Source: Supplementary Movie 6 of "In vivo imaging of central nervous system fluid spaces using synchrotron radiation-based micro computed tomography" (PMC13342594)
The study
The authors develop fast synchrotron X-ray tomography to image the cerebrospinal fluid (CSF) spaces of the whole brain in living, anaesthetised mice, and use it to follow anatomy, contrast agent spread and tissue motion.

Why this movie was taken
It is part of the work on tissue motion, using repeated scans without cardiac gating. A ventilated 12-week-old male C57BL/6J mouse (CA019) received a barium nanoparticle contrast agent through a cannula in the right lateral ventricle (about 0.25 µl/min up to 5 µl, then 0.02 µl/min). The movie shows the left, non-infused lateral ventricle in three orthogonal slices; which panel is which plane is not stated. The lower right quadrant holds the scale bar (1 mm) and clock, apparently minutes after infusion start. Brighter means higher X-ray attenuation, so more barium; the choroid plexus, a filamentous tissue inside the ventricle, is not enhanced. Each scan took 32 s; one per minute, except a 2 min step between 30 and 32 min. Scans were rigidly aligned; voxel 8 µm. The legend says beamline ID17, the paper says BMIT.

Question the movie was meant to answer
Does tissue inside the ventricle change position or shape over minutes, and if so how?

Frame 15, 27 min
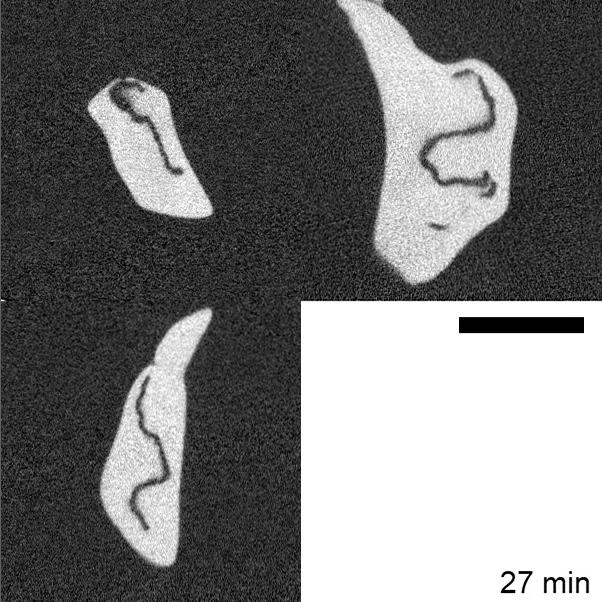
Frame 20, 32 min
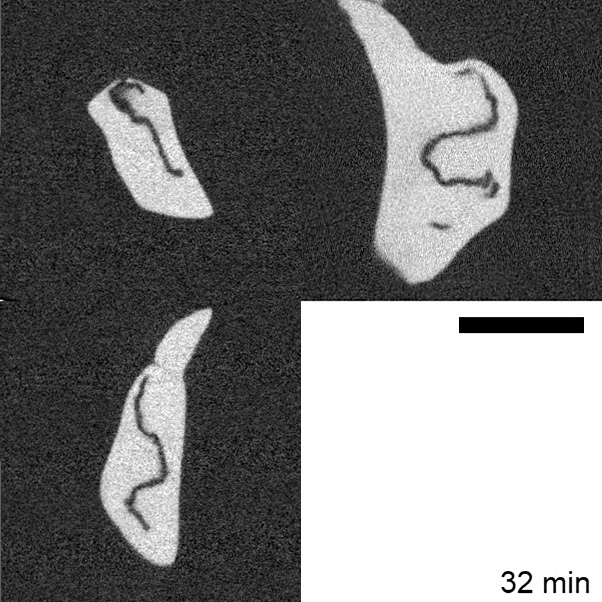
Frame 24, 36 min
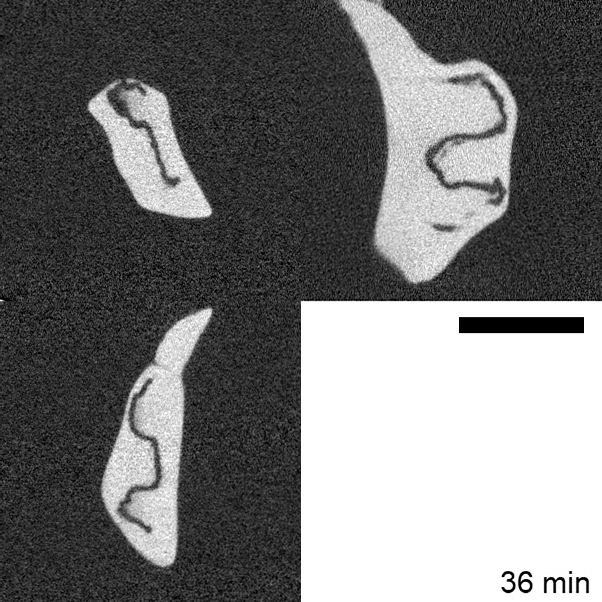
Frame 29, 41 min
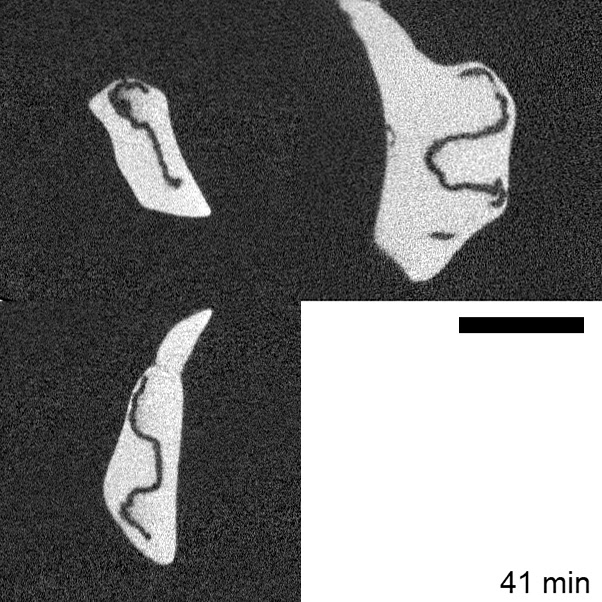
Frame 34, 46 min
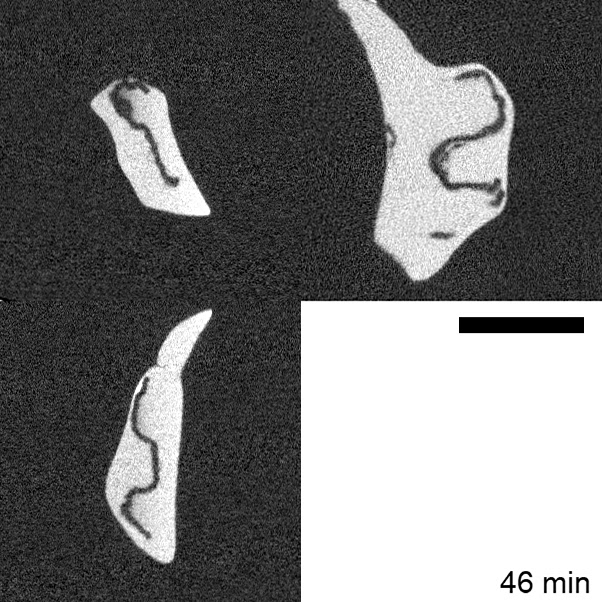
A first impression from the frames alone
Several independent trends change within a few minutes, suggesting one physiological transition at about 30-38 min. Seen: the lower plexus bend becomes pointed at 30-32 min, the loose end jumps at 33-34 min, the whole sheet drifts, the walls start moving inward, CSF stops fading, and from about 38 min it brightens again. Shape, volume and tracer trends all turn together, whereas the presumed infusion step was more than 10 min earlier. Inference: a change in blood pressure, ventilation/CO2, anaesthetic depth, spreading depolarisation or general decline could alter brain volume, CSF secretion and plexus filling together. The missing 31 min scan falls near the start, so a handling event is also possible. The background explains none of this.

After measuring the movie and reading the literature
Mouse brain ventricle abruptly starts shrinking during imaging
In the one mouse filmed, at about 32-34 minutes and roughly 40 minutes before it was put down, the left brain ventricle changed from a nearly steady size to continuous shrinkage, while its choroid plexus shifted in a burst and its tracer began brightening again; the cause is untested.

First, what is missing: no logs, full volumes or comparable second animal were available, so the cause is untested and this is one event in one mouse.

The observation itself holds. After one duplicated frame is removed, the left ventricle is nearly constant in size from 23 to about 32 min and then shrinks to the end. Breaks lie at 33.0, 33.2 and 31.6 min, and slice areas reach 0.82, 0.92 and 0.83 of their 30 min values by 48 min, 3 of 3 slices. A three-slice volume estimate falls about 20%, at 1.3% per minute against 0.1% before. The choroid plexus, quiet until 32 min, changes three times faster between 33 and 34 min and is back to baseline by 39-40. CSF brightness turns upward at 33.6-34.2 min in 3 of 3 slices, not at 38.

The turn is not perfectly clean. The lower-left area break precedes the brightness turn by about 2 min and may touch the missing 31 min scan. Wall breaks scatter from 30 to 37 min, and two walls drift back after 36-37 min, so some translation is mixed in.

I think these signals are linked, not independent: squeezing a cavity would move the plexus and change exchange with the infused side. A tracer gradient, lost by 30 min, returns, but in 2 of 3 slices only and in one of them after the brightness turn. The paper's 36-38 min subtraction shows the right ventricle's outer wall changing as if moving inward, a hint that the event is bilateral. Expansion of the surrounding brain is the best explanation, at about 60%; altered CSF secretion or outflow, a pump or cannula event, and handling remain. The infusion step fits the smaller shrinkage at 20-22 min, not this one.

The same animal supplies the paper's death comparison. Euthanasia was at 74 min and death at 78, so contraction began about 40 min earlier, in life. The paper quantifies plexus motion only at 36-38 min, inside the episode, and does not mention wall movement there. Whether shrinkage continued to the 58 min 'live' scan is unknown, so this is a caution about that baseline, not a demonstrated error.

Ventricular compression by an expanding brain is known in anaesthetised humans, and CSF uptake by tissue in early ischaemia and after death. What is left as new is the abrupt onset in a living mouse and its timing with plexus and tracer. Mouse63 shows no tracer reversal; its measured ventricle areas do decline late, gradually and at low contrast, so it is a weak control. Physiological logs and full volumes would decide.

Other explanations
1. Less CSF secretion or more outflow without brain swelling: about 13%. Gives less washout and a smaller cavity; does not by itself give the plexus burst.

2. Pump stop, leak or cannula change at about 33 min: about 12%. The stated rate step is 12-13 min too early and fits the 20-22 min step; the stated 5.75 µl at 58 min agrees with 0.02 µl/min, but no pump log was seen.

3. Handling at the missing scan, slice drift or registration: about 8%. Plexus change across the gap is at baseline, but the lower-left area break [30.9-32.4] does touch the gap and some wall motion is translation. Three shrinking slices argue against drift alone.

4. Death at 33 min: about 1%; the paper dates death to 78 min.

5. Other: about 6%.

Within the main explanation, CO2 or isoflurane, blood pressure, spreading depolarisation, general decline and osmotic swelling after subcutaneous glucose cannot be separated. Water absorption concentrating the tracer is also open: content falls 0.58 %/min while the proxy falls 1.27 %/min.

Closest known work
PMC13342594 (opened), nearest: same animal; ventricles contract after euthanasia and plexus moves at 36-38 min. New here: contraction about 40 min before euthanasia, its sharp onset, and its timing with the plexus burst and tracer reversal.

PMC12061420 (opened, passages): in anaesthetised humans, bursts expand the brain and slightly compress lateral ventricles; hypercapnia is used to raise blood volume and drive CSF. Same class of mechanism; differs in species, reversibility and duration.

PMC11163777 (opened, passages): review of early ischaemic oedema; cites CSF marker entry soon after spreading depolarisation and CSF intake after death. No living ventricle time course in the passages read.

PMC6338719 and PMC12224956: search listings only, not opened.

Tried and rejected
Infusion step: rejected for 33 min, fits 20-22 min. Gap as start of the plexus burst: rejected; as start of wall motion in the lower-left slice: not excluded. Edge sharpness as pulsation proxy: slow rise from about 190 to 215, no step, so it gave no support. The 43 min upper-right scan was mis-segmented (21,435 px against about 26,500); outliers of this kind were replaced by a local median in the proxy only. Row trackers BL430, BL525 and 'TR upper' jumped branches or stuck to edges and were discarded. Movie 2 areas outside about 16-24 min are weak because of low or changing contrast. Movie 1 was judged by eye only. Literature searches covered titles and abstracts only.

